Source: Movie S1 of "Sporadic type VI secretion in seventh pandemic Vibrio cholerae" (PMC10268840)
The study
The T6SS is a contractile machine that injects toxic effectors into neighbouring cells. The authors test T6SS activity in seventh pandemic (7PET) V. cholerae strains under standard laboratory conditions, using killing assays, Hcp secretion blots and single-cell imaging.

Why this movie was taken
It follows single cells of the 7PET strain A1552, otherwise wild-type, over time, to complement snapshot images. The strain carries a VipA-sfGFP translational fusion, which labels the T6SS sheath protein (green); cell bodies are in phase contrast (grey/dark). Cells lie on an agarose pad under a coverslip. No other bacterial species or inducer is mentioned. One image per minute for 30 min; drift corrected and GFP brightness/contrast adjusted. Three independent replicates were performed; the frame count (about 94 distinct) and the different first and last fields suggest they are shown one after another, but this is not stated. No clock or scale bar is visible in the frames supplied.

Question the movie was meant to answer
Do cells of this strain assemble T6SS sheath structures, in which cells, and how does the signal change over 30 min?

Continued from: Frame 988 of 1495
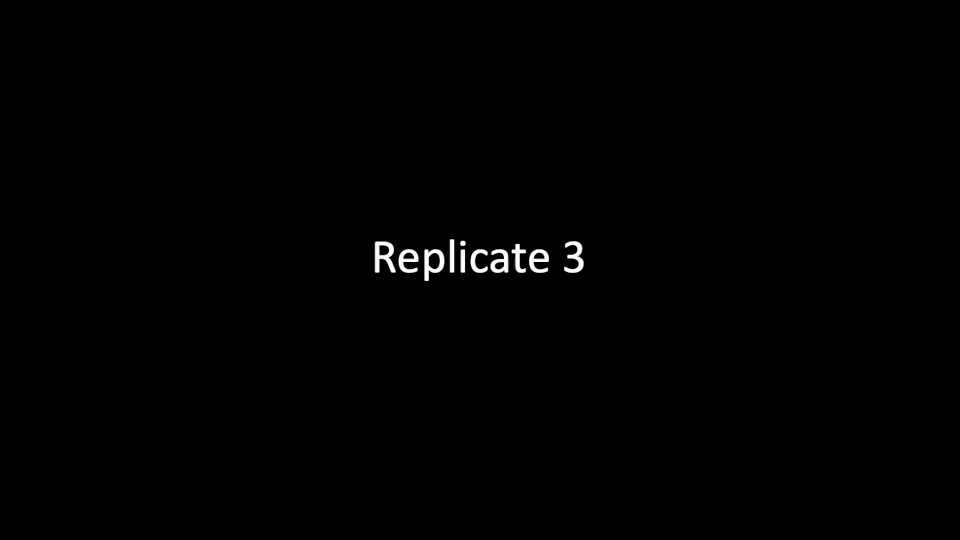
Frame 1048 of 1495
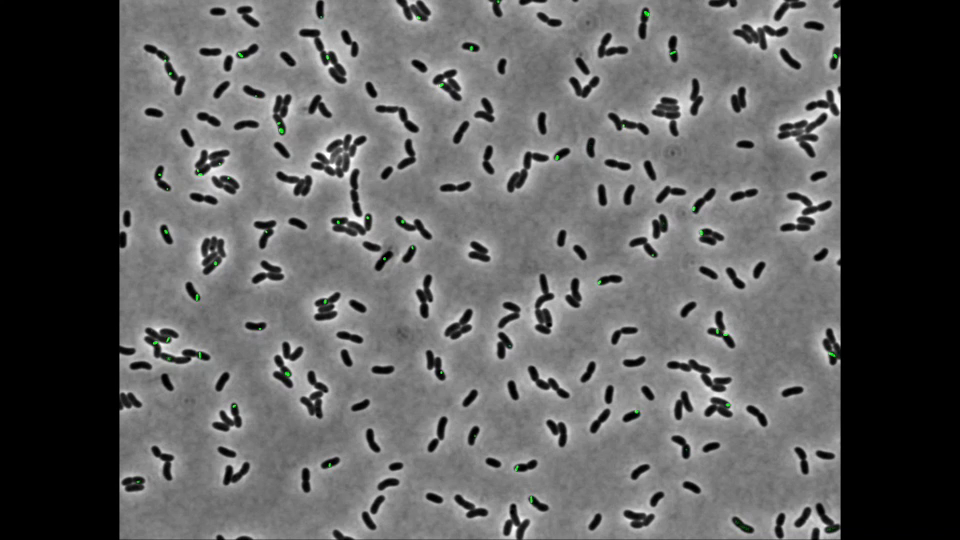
A third A1552 population is also assembling T6SS sheaths without added prey or inducer, and more cells are engaged than at the start of the earlier samples. Roughly 50 cells hold VipA foci or bars, about twice the earlier starting counts, in a field with about 20-30% more bacteria, perhaps 330 in all; the share that is active, about 15%, is therefore still clearly higher. Higher T6SS expression or a different growth state at plating could explain this, although adjusted GFP contrast may also reveal fainter foci here.

Many structures are compact foci, often near a pole or the cell edge, and could be young, contracted or end-on sheaths; others are short bars. One cell at the tip of a small group carries a large polar focus plus a second one, so it probably runs two machines, while its touching sisters are dark. A few rods instead glow throughout, as expected when VipA is present but not yet assembled, or has just been released. Lone rods are positive, yet a packed cluster of about a dozen cells shows no sheath, again arguing that contact neither is needed nor suffices. Many rods are constricted, consistent with division, and no clear lysis is visible. Turnover needs later images.

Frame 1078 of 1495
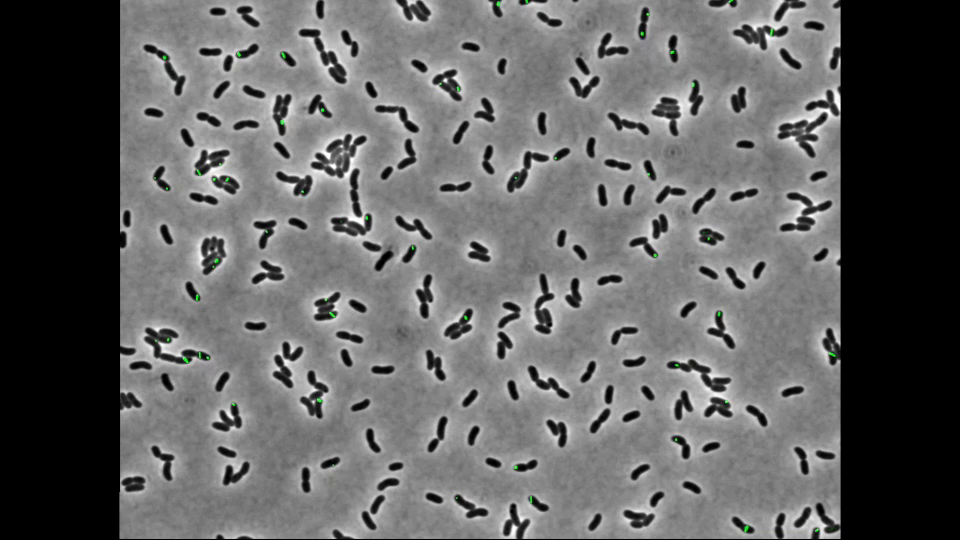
The third population recycles its T6SS sheaths as the others did, over about two minutes, with individual machines at different stages even inside one cell. One rod shows assembly most directly: its VipA signal fills the cell in the first image, and a minute later the diffuse signal is gone and a bar spans the cell's width. The sheath has apparently drawn in most of the free subunits.

In the two-machine cell at the tip of its group, the large polar VipA focus shrinks and then vanishes, fitting ClpV disassembly, while the second structure persists and brightens. The two are therefore not taken apart in step, though freed subunits could feed the remaining one. A lone rod's focus fades stepwise to nothing, and a bar in another rod, seen in two images, becomes a compact focus, as contraction would predict. In a chain, one cell gains a bar that lasts into the next image. Its end cell keeps a full-width bar while adding a polar focus, so one sheath may wait as another forms or fires.

Close to fifty cells remain positive, almost unchanged, so this sample's higher activity is sustained so far. The large packed cluster stays dark, and no cell visibly lyses.

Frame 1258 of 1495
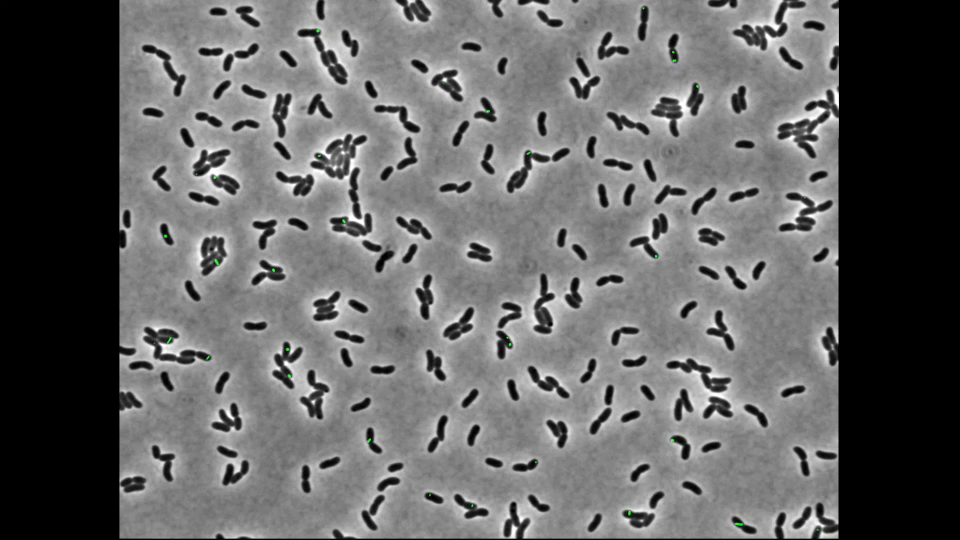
The third population keeps recycling its T6SS, but with fewer machines assembled at once: over about 12 minutes, VipA-positive cells fall from nearly fifty to about twenty-five. Bright bars remain, and halving the brightness of every early sheath would hide almost none of them, so bleaching alone is unlikely; lower subunit supply or changing conditions on the pad could contribute.

In a side-by-side group, a cell that glowed evenly at first builds a bar, which shortens to a focus, dwindles and disappears, fitting assembly from the free pool, contraction and ClpV disassembly. A touching sister, dark until then, next builds a full-width bar that also gives way to a focus and then nothing. *Pseudomonas aeruginosa* can fire back at an attacker, but one sequence here may be coincidence. Another evenly glowing rod likewise gathers its VipA into a full-width bar. A cell near the side-by-side group loses its polar focus within two minutes and regains one at the same pole about ten minutes later, suggesting reuse of a preferred site.

The large packed cluster was not permanently inactive: edge cells now build sheaths. Cell bodies enlarge only slightly, and no new lysis is clear.

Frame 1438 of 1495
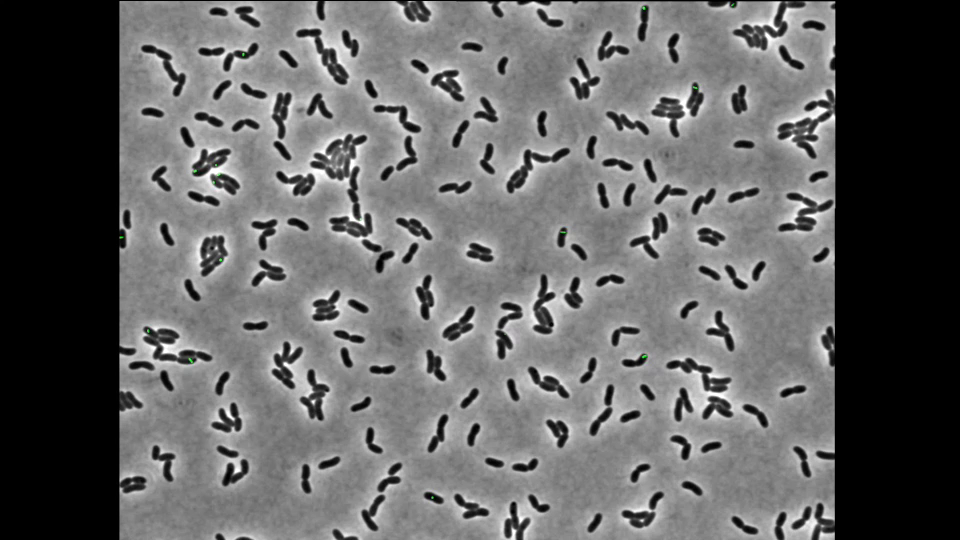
The third population goes on losing T6SS sheaths for about four or five minutes and then levels off: VipA structures fall from about twenty-five to about fifteen and then stay between about thirteen and seventeen for the remaining seven or so minutes, against some fifty at the start. A fall this large is hard to put down to chance. Lower expression or energy on the pad is probable; bleaching could hide faint foci, though sharp bars still form. The steady level afterwards means that assembly and disassembly balance again, at about a third of the early activity.

Individual machines still cycle. In a touching pair, the end cell loses its polar focus, stays dark for several samples, then builds a crosswise bar near the same pole about nine minutes later and keeps it to the end of the interval, as reuse of an anchor would predict. In a small group, a newly appeared focus dwindles and vanishes, fitting ClpV disassembly. In a lone pair, one cell's crosswise bar lasts at least three minutes at the same place and angle, so an extended sheath can probably wait.

Many rods are now kinked at the septum into offset daughters, so division continues, and no cell visibly lyses.

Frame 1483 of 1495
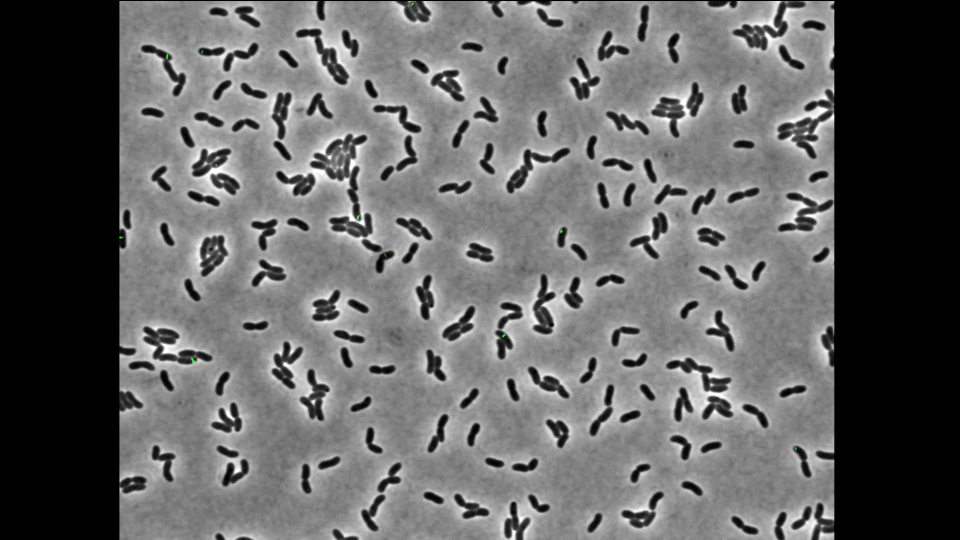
The T6SS is still firing and recycling as the third population's record nears its end, and one cell goes through nearly the whole sequence over three minutes. At the tip of a small touching group, a crosswise VipA bar becomes a compact focus at the cell edge, then dwindles until almost nothing is left. This fits contraction toward the envelope-anchored baseplate, then ClpV disassembly. In a lone pair, a crosswise bar is still at the same place and angle in the first three images here, after several minutes there, and then becomes a focus. *V. cholerae* sheaths can assemble in 20-30 seconds [PMC4632598], so this one probably waited extended for minutes before contracting, although exact rebuilding between exposures remains possible.

Several dark cells gain foci or bars, including two in neighbouring chains in the last image, so assembly continues. Gains and losses are close to balanced, leaving about fourteen structures, so the low plateau holds rather than the decline resuming.

The sisters touching the cell that apparently fired stay intact, as shared immunity predicts. All three samples have now assembled and recycled sheaths without prey or an added inducer.

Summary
*V. cholerae* A1552 repeatedly builds and dismantles T6SS machines. In other work, a VipA/VipB sheath extends from an anchored baseplate in 20-30 seconds, contracts within milliseconds to drive out the Hcp tube, and is recycled by ClpV over tens of seconds [PMC4632598].

Three populations are each shown as 29 or 30 one-minute images. In the first (frames 61 to 495), VipA structures rise from about 25 at the start to about 40 at 6 minutes, then fall to about sixteen. In the second (556 to 987), they rise from about 20 to above 30 within 3 minutes, dip and rebound, and end at about fifteen. In the third (from 1048), 50-60 structures persist for about 5 minutes, fall to about fifteen by 18 minutes, then stay level.

Bars become compact foci, vanish and often return in the same cell, fitting extension, contraction, disassembly and reassembly, though one-minute sampling misses contraction itself. In a few cells, diffuse VipA gathers into a new sheath, and in one a sheath first dissolves into that pool. Many rods kink apart at their septa, while total cell area grows only about 10%. No cell visibly dies after a neighbour's apparent firing.

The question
The movie clearly answers that A1552 assembles sheaths: all three populations do so without prey or an added inducer (frames 61, 556 and 1048). It also shows which cells do: a minority at any moment, roughly 5 to 15%, in lone rods, pairs and clusters. Membership changes over minutes (586 to 766), and about a quarter to a third of cell bodies are positive at least once. The change over time is largely answered: individual structures usually last three to four minutes, and in every population the number ends at half its peak or less. Halving sheath brightness at the peak would hide at most a fifth of structures, so bleaching alone does not explain this, but adjusted contrast prevents firm conclusions about VipA amount. Effector delivery, killing and other 7PET strains are not tested here.

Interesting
1. Sheath number rises or stays high for the first minutes on the pad and then falls, to a lasting low level in the first and third populations. Plating might briefly stimulate assembly, or nutrient, oxygen or energy limitation might reduce it. I am fairly sure of the fall, unsure of its cause. Test by varying exposure and pad age, supplying fresh medium, and adding a constitutive sfGFP control.

2. Activity is concentrated in certain cells: in the first population about 165 separate episodes fall in about 90 cell bodies, where random choice would use about 130, and the other two show the same bias. Lasting differences in T6SS expression are probable. Test with a promoter reporter in the same cells.

3. Some bars keep their place and angle for five minutes or more before becoming a focus (frames 1393 to 1483). Extended sheaths may wait for a firing signal. Confidence is moderate to good, because exact rebuilding would look alike. Test by imaging every few seconds with labelled TssJLM or baseplate proteins, and a contraction-defective sheath as control.

4. Two touching cells in the second population lyse about eight minutes apart (frames 586 and 706), with no sheath seen in their group. Prophage induction or envelope damage is likelier than T6SS attack, but this is one event. Compare lysis rates in a T6SS-null mutant, a prophage-deleted strain and an immunity-gene mutant.

